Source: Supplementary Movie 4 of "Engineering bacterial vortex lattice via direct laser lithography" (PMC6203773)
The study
The authors place a dense suspension of swimming Bacillus subtilis (strain 1085, about 10^10 cells per cm3) in a hanging drop pierced by square arrays of 3D-printed vertical pillars, 14 µm wide, and study how the pillars affect collective swimming.

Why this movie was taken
It is an analysed version of Supplementary Movie 3, using large 9 × 9 pillar arrays so that squares away from the array edge can be followed. Transmitted light, ×10 objective, grey-scale. Pillars are small bright spots; a meniscus distorts the image around each. Diamond overlays mark the analysed region between four pillars, coloured by the sign of net rotation computed from the measured flow: red clockwise, blue counterclockwise. Five arrays have pillar spacings of 50–90 µm in 10 µm steps; judging by the frames, 90 (top left), 80 (top right), 70 (bottom left), 60 (bottom middle) and 50 µm (bottom right), some cut off by the frame. Between arrays is pillar-free suspension. Played at real-time speed; no clock or scale bar.

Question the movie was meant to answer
How is rotation direction distributed over each array, how does it change with time, and does this depend on pillar spacing?

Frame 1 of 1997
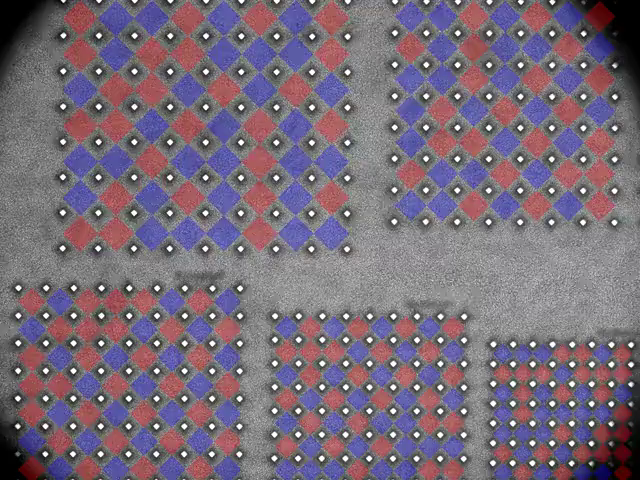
Each array is filled with swimming Bacillus subtilis, rods a few micrometres long driven by rotating flagellar bundles. Each cell pushes fluid out fore and aft; at this density, steric alignment and these flows make neighbours swim together in jets and swirls. In unconfined dense suspensions, such bacterial turbulence has short-lived vortices typically tens of micrometres across. The pillars do not enclose the cells, but probably act as obstacles that pin swirls between them. Neighbouring vortices share an open boundary, where opposite rotation lets both streams run the same way, whereas equal rotation makes them shear. The experiment asks whether pillar spacing close to the natural swirl size yields a stable alternating lattice.

Collective motion is already under way, since the first map assigns both rotation senses in every array. In the 70 and 60 µm arrays, many neighbours counter-rotate, forming checkerboard patches interrupted by same-sense neighbours. The 90 and 80 µm arrays are more mixed, and the 50 µm array contains same-sense clusters, though its dim corner may be measured less reliably. Individual cells are unresolved, and sign alone reveals neither vortex strength nor persistence, so one frame cannot distinguish lasting order from a passing arrangement.

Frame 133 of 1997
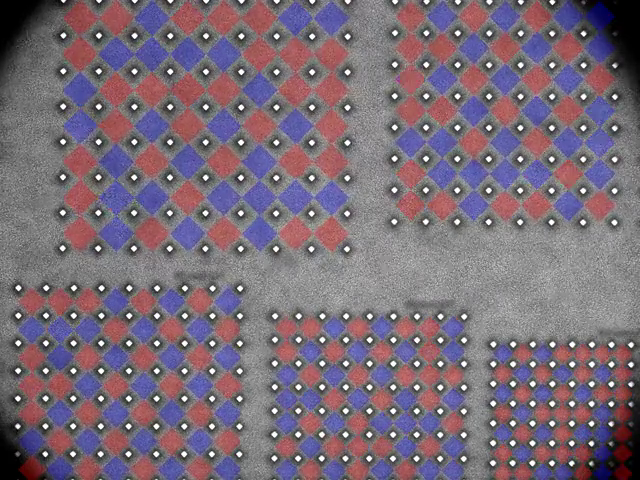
The swarm is still turbulent, but the pillars appear to impose memory on it in most arrays. In the 70 µm array, most squares away from the upper rows show the same rotation as before, so the checkerboard keeps its phase, which is stronger evidence of anchored vortices than one map gave. The 80 µm array behaves similarly inside: along one mid-array row, the five central squares keep alternating nearly throughout. Squares near its lower and side edges reverse repeatedly, probably because jets from the adjoining unconfined suspension disrupt them. That makes 80 µm more ordered than the first frame suggested.

At 90 µm, many squares switch sense and same-sense clusters form and break up, as if neighbouring swirls couple weakly or drift off their sites, although a few central squares mostly keep one alternating phase. The 60 µm array is nearly as steady as the 70 µm one: its middle rows hold one phase about 95% of the time, with faults at the margins. The 50 µm squares change sign most often, yet the central ones keep returning to one checkerboard phase. That looks like weak rotation flickering around a remembered sense, not free reshuffling. Reversal here means the collective stream changes direction, not that individual flagella do.

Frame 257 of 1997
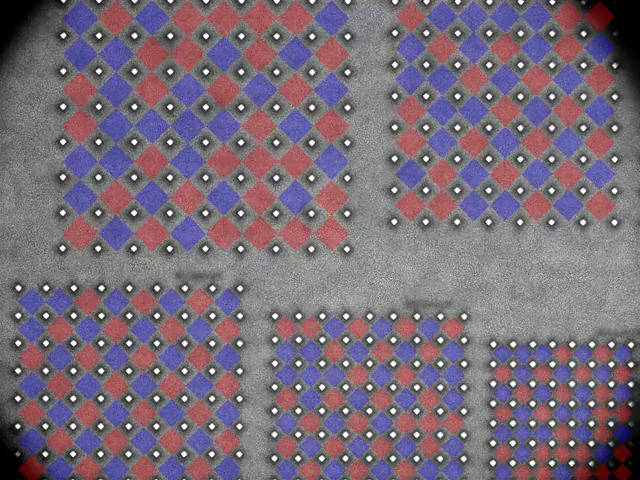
The vortices in the 70 µm array are now locked into a nearly complete antiferromagnetic lattice, the alternating pattern in which every swirl counter-rotates against its neighbours. Its misfits in the upper rows and along one side have mostly flipped into step, without the interior changing phase, and one remains at a corner. Neighbours probably correct a misfit by dragging its cells along their shared streams. Corner and edge swirls have fewer neighbours and face the open turbulence.

The 80 µm array orders similarly: its lower rows lose same-sense runs and rejoin the established phase, though the outermost rows still err. At 90 µm, order comes and goes: the lower part forms a near-clean checkerboard midway, then same-sense runs reappear along the edge and inside, while the central core mostly keeps its phase. Coupling thus exists there but probably cannot hold larger, less stable swirls throughout the array. The 60 µm interior keeps its phase, with its faults mainly in the outer columns. The 50 µm squares still flip often and scatter same-sense pairs at the margins, but the centre stays in one alternating phase more than nine-tenths of the time, so even these small swirls share a lattice.

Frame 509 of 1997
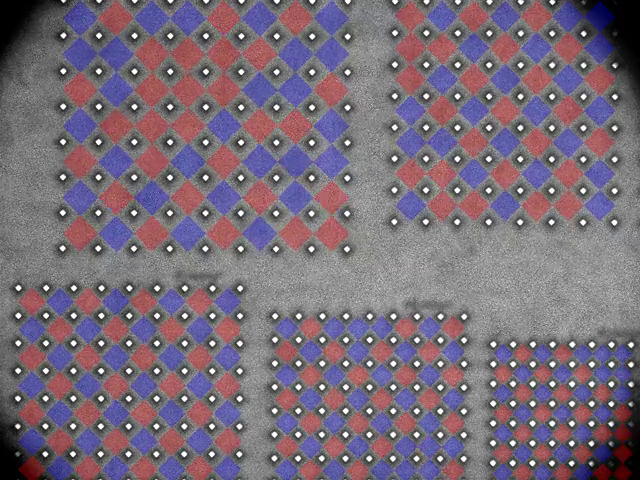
The 70 µm lattice now behaves like a self-maintaining pattern. Its corner misfit has flipped into step, giving alternating rotation in every visible square. Edge squares err briefly along the way, but the interior keeps its original phase, so swimmers are continually replenishing the same swirls. Neither sense is inherently favoured, so the persistence probably comes from each vortex being held by its counter-rotating neighbours.

The 80 µm interior also keeps its phase, and much of its upper part joins it, but the side and lower edges keep reversing and finish with same-sense pairs. At 90 µm, a checkerboard patch along the side facing the 80 µm array lasts for much of the interval, then breaks into same-sense clusters. Alternation can therefore survive there for a while, but it is not locked.

The 60 µm array's middle rows keep their phase about 98% of the time, with most errors at the margins. The 50 µm centre does nearly as well, and the whole array ends largely alternating away from its dim corner, in the phase it has favoured from the start.

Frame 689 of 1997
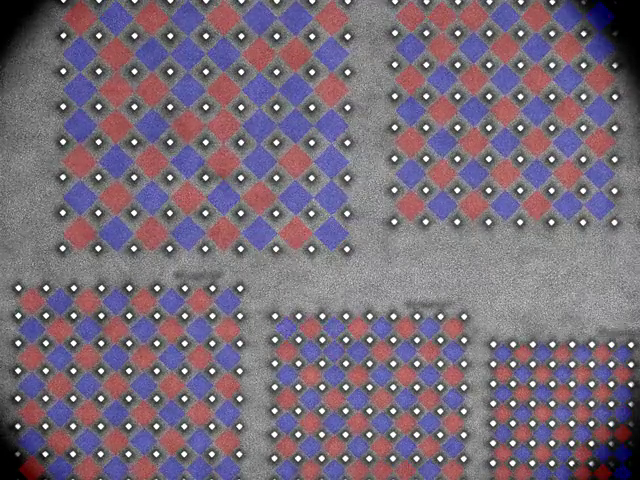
Most arrays hold their established phases, and their changes are repair at weak spots. The 70 µm lattice remains almost unchanged, as expected if each swirl is stabilised by its counter-rotating neighbours. In the 80 µm array, misfits along the lower and side edges come into step, leaving near-complete alternation with errors mainly at the corners; the ordered interior probably acts as a template for its margin.

The 90 µm array is the exception. Its central core, mostly in one phase until now, falls out of step for much of the interval, while its lower corner away from the 80 µm array largely keeps one phase. The adjoining bottom row loses alternation repeatedly, then returns to its earlier phase, probably re-entrained by the swirls above. Local memory therefore exists even here, but it can fail in the middle, and facing open turbulence does not always destabilise a swirl.

Middle rows at 60 µm keep their phase while the top row improves and the lowest visible row keeps a few same-sense runs. At 50 µm, the central squares hold their alternating phase almost throughout, with flips mostly brief and near the dim corner.

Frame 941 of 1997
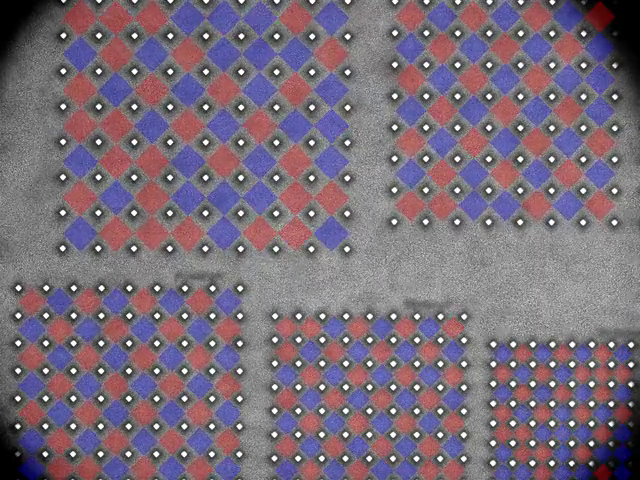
The lower corner of the 90 µm array loses its memory in this interval. That corner, away from the 80 µm array, had held one phase; it breaks into same-sense clusters, and several of its squares emerge rotating the opposite way. Meanwhile the middle rows rebuild a checkerboard in the old phase after the core's lapse. Persistence in any one place is therefore only temporary: neighbours can entrain one another, but probably too weakly to hold large swirls against turbulent jets.

By contrast, disturbances heal in the 80 µm array. Second and third squares of its bottom row repeatedly reverse, and a misfit briefly reaches the row above before that row recovers; the top visible row, which has another row beyond the frame, comes into step. The 70 µm interior does not visibly change phase, and errors stay at the margins.

The 60 µm middle rows hold while the top row is disrupted and largely recovers. At 50 µm the centre stays in phase about 97% of the time. Its same-sense clusters form mainly along the lowest visible row, next to the vignetted corner, and among the outer squares.

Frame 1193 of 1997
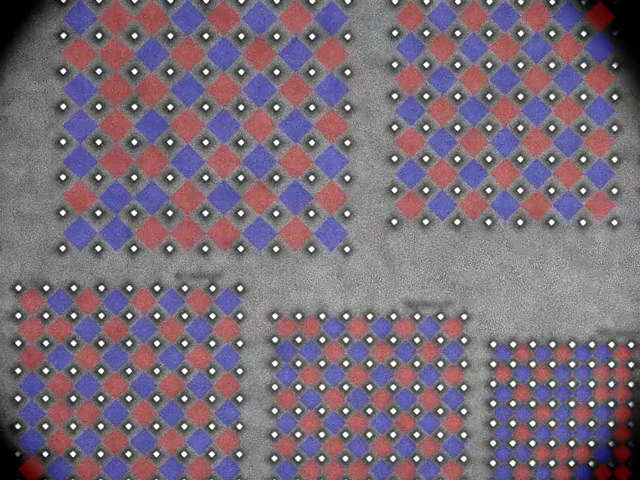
The 90 µm array now resembles two competing lattices. On the side facing the 80 µm array, five columns form an almost complete checkerboard. Central squares in rows three and four hold their old phase nearly throughout, and this core probably entrains the squares around it. The outer column opposite alternates largely in the other phase, and same-sense pairs beside it mark the mismatch. In row three, the two outermost squares reverse midway and stay reversed. Since both phases satisfy neighbouring vortices equally, such boundaries could persist until turbulence shifts them.

The 80 µm lattice acquires scattered same-sense runs midway, then recovers its original phase in every visible square, including the troublesome bottom row. Errors at 70 µm reach the second column from the outer side, but the interior holds. The 60 µm middle rows also hold while its margins err. At 50 µm the upper and lower rows lose much of their alternation and same-sense clusters spread by the end, although central squares still spend about nine-tenths of the interval in their usual phase.

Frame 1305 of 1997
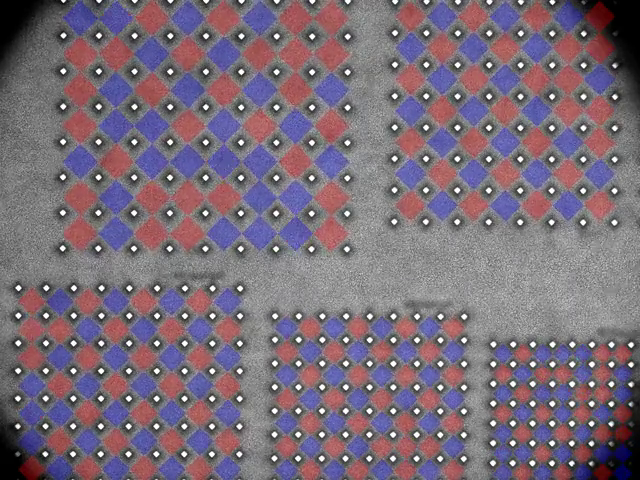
The 90 µm array's two-lattice arrangement breaks down, showing how easily large vortices lose a phase that neighbours impose. The outer column loses its alternation, while row three's two outermost squares rejoin the older phase. That boundary therefore did not persist as I had thought possible.

The open bottom row is restless as well. Twice, seven of its eight vortices turn counterclockwise at once, but neither state outlasts a few frames, and four of the seven are simply in their usual sense. A coherent stream along that edge could push the others, but the sign map cannot show it and chance flips would look the same. The row keeps splitting into changing clusters. Rows three to five facing the 80 µm array still alternate almost throughout, until row five finally gains a four-square run.

In the 80 µm array, misfits appear late in the two outermost visible columns, but the interior and bottom row hold. The 70 µm lattice heals its second-column error, leaving only outer-column misfits. At 60 µm, an upper corner comes into step and nearly every square alternates, whereas 50 µm is at its least ordered, with same-sense runs in its upper rows.

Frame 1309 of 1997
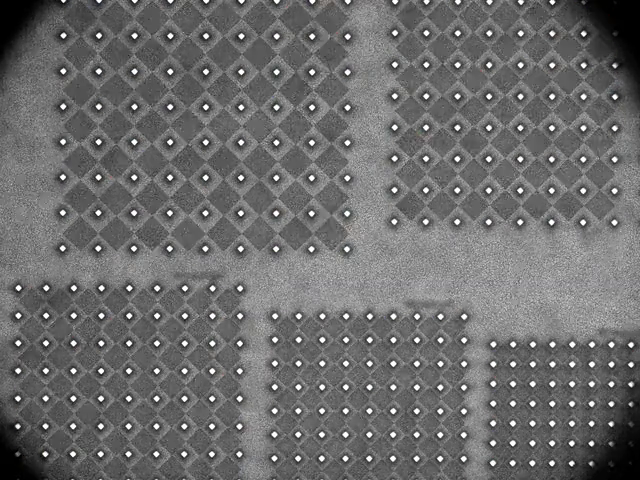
The vortices have probably not changed here: the rotation readout disappears from all five arrays at once, within four frames, so this is a change in the analysis display and not an event in the suspension. Collective swimming could hardly stop that way. Dense *B. subtilis* swims collectively at about 43 µm/s and its flow stays correlated for about 3 s in another study [PMC10503537]. Single weak swirls in this movie do change sign within four frames, but only some 2% of squares at 70 µm and 13% at 50 µm do so in a typical step, never all together. Oxygen depletion, which does slow these cells in other dense suspensions, would probably act gradually and unevenly. Even weak flow would normally give a flickering sign, not a uniform blank.

The darker diamonds are therefore not evidence of cells leaving the vortices or losing motility. The last reliable state remains near-complete alternation at 60, 70 and 80 µm, with errors toward their margins, and same-sense clusters in the lower 90 µm array. Whether those phases persist can be judged only if rotation is mapped again.

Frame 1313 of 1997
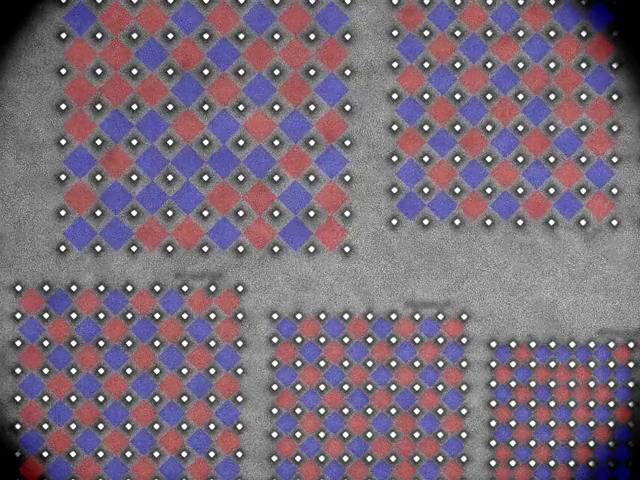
The vortices evidently kept turning while the readout was missing. When rotation is mapped again, the arrays hold the kind of order they had just before the blank, which supports my reading of it as a gap in the display. At 90 µm, even the four-square counterclockwise run in row five is still there, with same-sense clusters above and below it. Had swimming stopped and restarted, neighbours would probably have chosen their senses afresh, and such a detailed pattern would be unlikely to return.

The 70 µm lattice alternates almost throughout, with a same-sense pair at an upper corner. The 80 µm interior is also ordered, with misfits in its outer column and a bottom-row corner vortex that rotates with both its neighbours. Most of the 60 µm array alternates, apart from runs near its lower edge, while 50 µm retains clusters. Only a few frames have passed, so this shows continuity and does not test long-term stability.

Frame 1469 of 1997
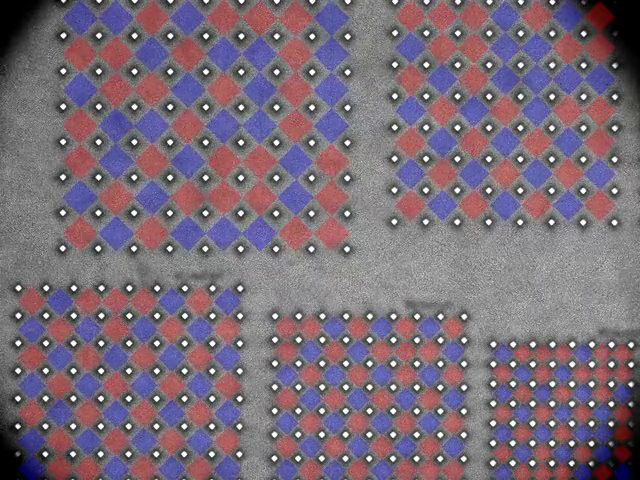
The 90 µm vortices trade order between one part of the array and another, as expected if coupling is real but too weak to pin large swirls. The counterclockwise run in row five spreads to six squares, then breaks up. By the end, the lower corner away from the 80 µm array alternates again in the phase of the central core, probably entrained by it. Meanwhile, row four's three outermost vortices on the opposite side reverse one after another, with some wavering, and end reversed, so the formerly better-ordered side is now out of step.

The 80 µm lattice heals its bottom-row corner, but by the end several upper squares have flipped, including some inside the margin. Its interior is therefore not as immune as my earlier notes implied; whether this heals remains untested.

The 70 µm interior keeps its phase, with errors only in its top row and outer corner. The 60 µm middle rows hold while the top row is disrupted and partly recovers. At 50 µm, the upper same-sense runs change from mainly counterclockwise to clockwise, but they are short-lived faults on a steady background: the squares between them keep their usual senses, and the array returns to alternation in between.

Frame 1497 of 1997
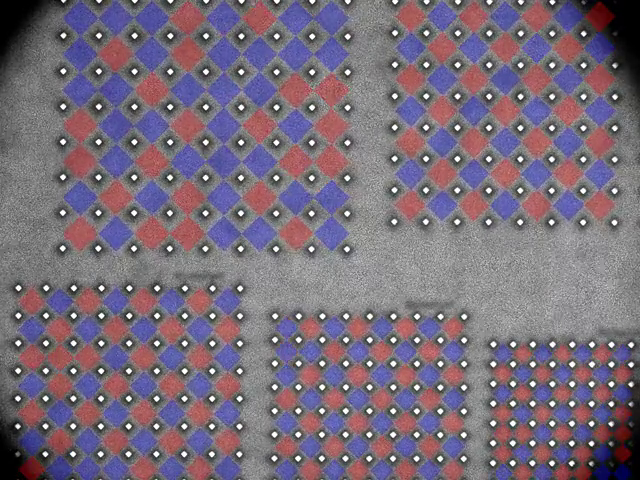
The 80 µm lattice repairs itself, answering for now the question left open last time. Its flipped upper vortices return to the original phase; the rows nearest the intact interior recover before the top ones, until every visible square alternates. The ordered core probably acts as a template, with neighbours dragging misfit swirls back into step.

The 90 µm array also regains some order, but less completely. Row four's three outermost vortices on the side facing the 80 µm array turn back from the edge inward, with one relapse, so that reversal was temporary. A counterclockwise cluster forms beside them and only partly breaks up, while similar runs fill much of the upper rows. Local alternation thus spreads without locking the whole array.

At 70 µm the top row comes into step, while one second-column square and one square in the lowest visible row err. The 60 µm top row alternates again. Upper 50 µm vortices also finish alternating, in their usual phase, after passing through same-sense runs.

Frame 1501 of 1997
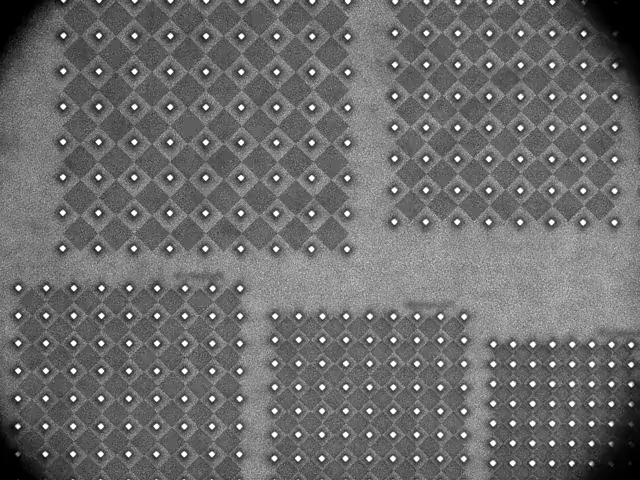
The vortices have probably not changed. The rotation readout disappears from all five arrays together within four frames, as it did at frame 1309, when almost the same pattern returned once mapping resumed. I therefore read this as another gap in the display. Arrays separated by open, turbulent suspension have no plausible way to stop in unison, and vortices that differ so much in stability would not be expected to fail together. Collective swimming itself cannot be judged from this single grey image, because individual cells are unresolved and no flow direction is shown.

The last reliable state is therefore the one just before the gap: complete visible alternation at 80 µm, near-complete alternation at 60 and 70 µm, and large counterclockwise clusters in the upper 90 µm array. If the vortices are still turning, the ordered interiors should return in phase. The 90 and 50 µm arrays ordinarily change about one square in seven over eight frames, so some of their squares should differ even if nothing was interrupted. A rearranged 60 or 70 µm interior would count against continuity.

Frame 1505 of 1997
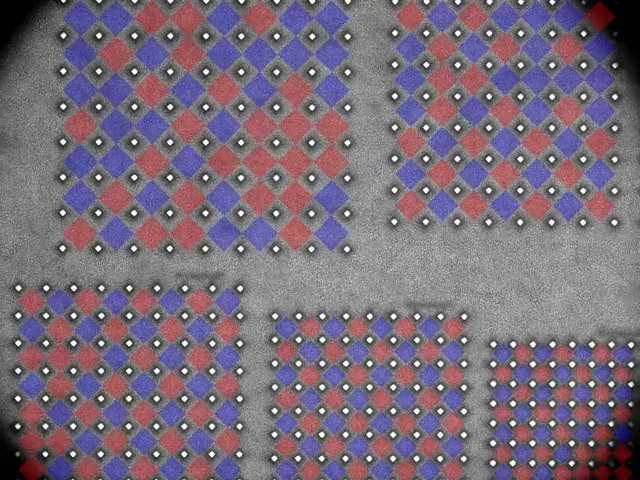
The vortices kept turning through the gap, since the ordered arrays resume in their established phases. The 70 µm lattice still alternates except in its outer two columns, the 60 µm array alternates in every visible square, and the upper 50 µm squares largely alternate. The 80 µm array keeps its phase in the lower four rows.

Its upper part has picked up new faults: row three now contains a four-square counterclockwise run, where every visible square alternated eight frames ago. At 90 µm a counterclockwise run survives in row two, but nine touching vortices in rows four to six, toward the 80 µm array, now rotate clockwise together.

These changes are no larger than the system's normal pace. About one 90 µm square in seven has a new sense, the same share as in any ordinary eight frames, and the 80 µm change of one in ten lies within its usual range. Nothing therefore suggests that time is missing. Probably the squares that changed had weak net rotation, whose sign flips easily, and the well-anchored cores persist.

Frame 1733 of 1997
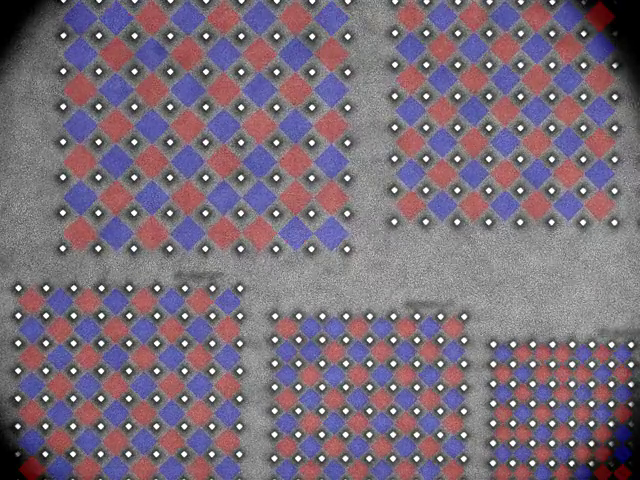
The 90 µm array, usually the least ordered, falls almost entirely into one alternating phase. Early on its same-sense clusters keep forming and dissolving, then most of rows four to seven come into step, and rows two and three follow. The final phase matches the central core in rows three and four, which probably entrained its surroundings. Only an upper corner vortex and a two-by-two block near the lower edge, which alternates internally in the opposite phase, remain out of step. Coupling can thus order nearly the whole array, although earlier breakdowns make lasting order doubtful.

Row three's counterclockwise run at 80 µm vanishes within a few frames, so it was a brief fault; other upper squares go on erring for longer. Later same-sense runs in the lower rows also resolve. The 70 µm outer columns come into step, so both arrays now alternate in every visible square. Middle rows hold at 60 µm while one upper corner errs. The 50 µm centre keeps its usual phase about 98% of the time, with one clockwise run in the upper squares at the end.

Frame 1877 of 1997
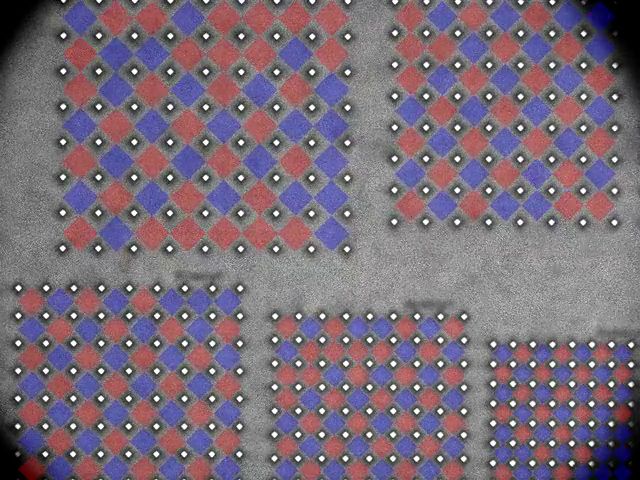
The 90 µm array cannot keep the near-complete alternation it had just reached, although its centre does. Its upper two rows fall into clusters, mostly clockwise, and the bottom row passes through changing same-sense runs to end with five clockwise neighbours. The core in rows three and four holds the old phase without a break, and row six is back in step except at its outer end, so the two-by-two block of opposite phase has dissolved. The core probably keeps entraining nearby swirls, but turbulence reaching the large, loosely pinned vortices around it undoes that order.

The 80 µm array acquires misfits in its upper and bottom rows while its interior ends in phase. At 70 µm, two neighbouring vortices in the top row reverse, recover and reverse again, yet the vortices below stay locked, showing that a fault can remain local. The 60 µm array has its longest fault so far, with clockwise runs in its upper rows, but better order below. The 50 µm centre keeps its usual phase about 93% of the time and the upper squares largely alternate; the uniform dim corner is unreliable.

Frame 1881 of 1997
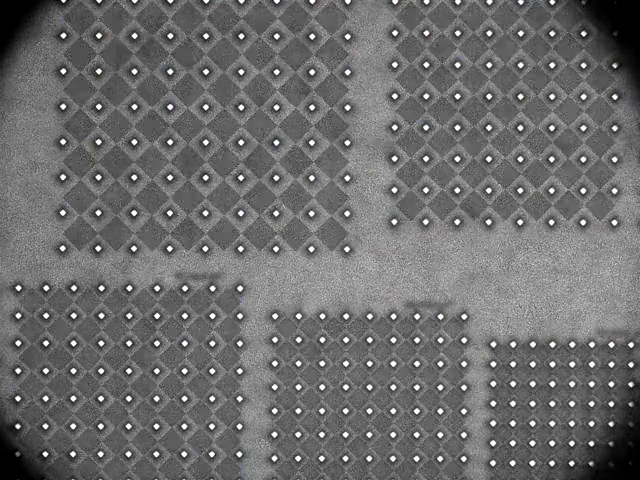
The vortices are probably still turning. For the third time the rotation readout drops out of all five arrays within four frames, and after both earlier gaps the ordered cores resumed in their established phases. A real, simultaneous loss of swimming would be very unlikely across arrays whose vortices differ so much in stability. The suspension itself shows no visible change, though at this magnification that cannot confirm motility.

The last reliable state is therefore the preceding map: interiors in phase at 60, 70 and 80 µm, a 50 µm array alternating through most of its centre, and a 90 µm array with an ordered core and five clockwise neighbours along its bottom row. The fair test of continuity is whether the 60, 70 and 80 µm interiors return in phase; weakly rotating 90 and 50 µm squares may differ without implying any interruption in swimming.

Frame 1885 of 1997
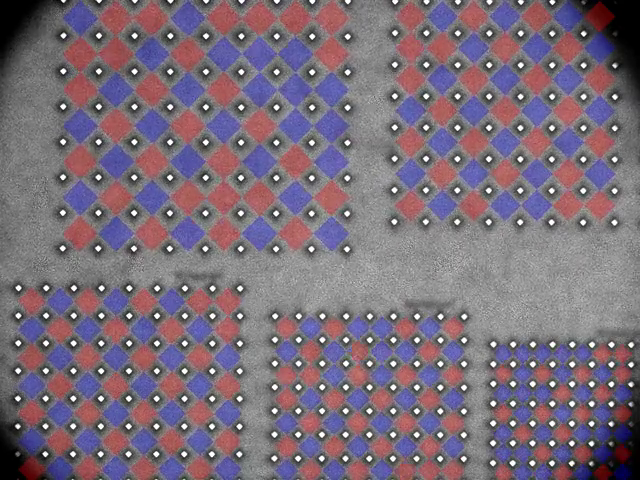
The vortices come back strongly ordered and in the phases they had before the gap, so collective swimming evidently continued through it. The 70 µm lattice alternates in every visible square except one outer top corner, and the 80 µm array alternates without fault through rows three to six, with misfits only at its upper side and in the bottom row. Compared with the last map, only about 4% of the 70 µm squares and 2% of the 80 µm squares have changed sense.

The 90 µm array has changed most to the eye. The five clockwise neighbours along its bottom row are replaced by complete alternation, joined to an alternating core in rows three to seven with only a few misfits, while its top rows stay clustered. At 50 µm, the top row now holds a five-square counterclockwise run. Yet only about one square in seven or eight has changed in these two arrays, as in any eight frames. The bottom row needed just two reversals, of misfits lying between correctly turning neighbours, so no missing time is needed to explain it. The 60 µm interior also returns in phase, but its upper corner keeps its faults.

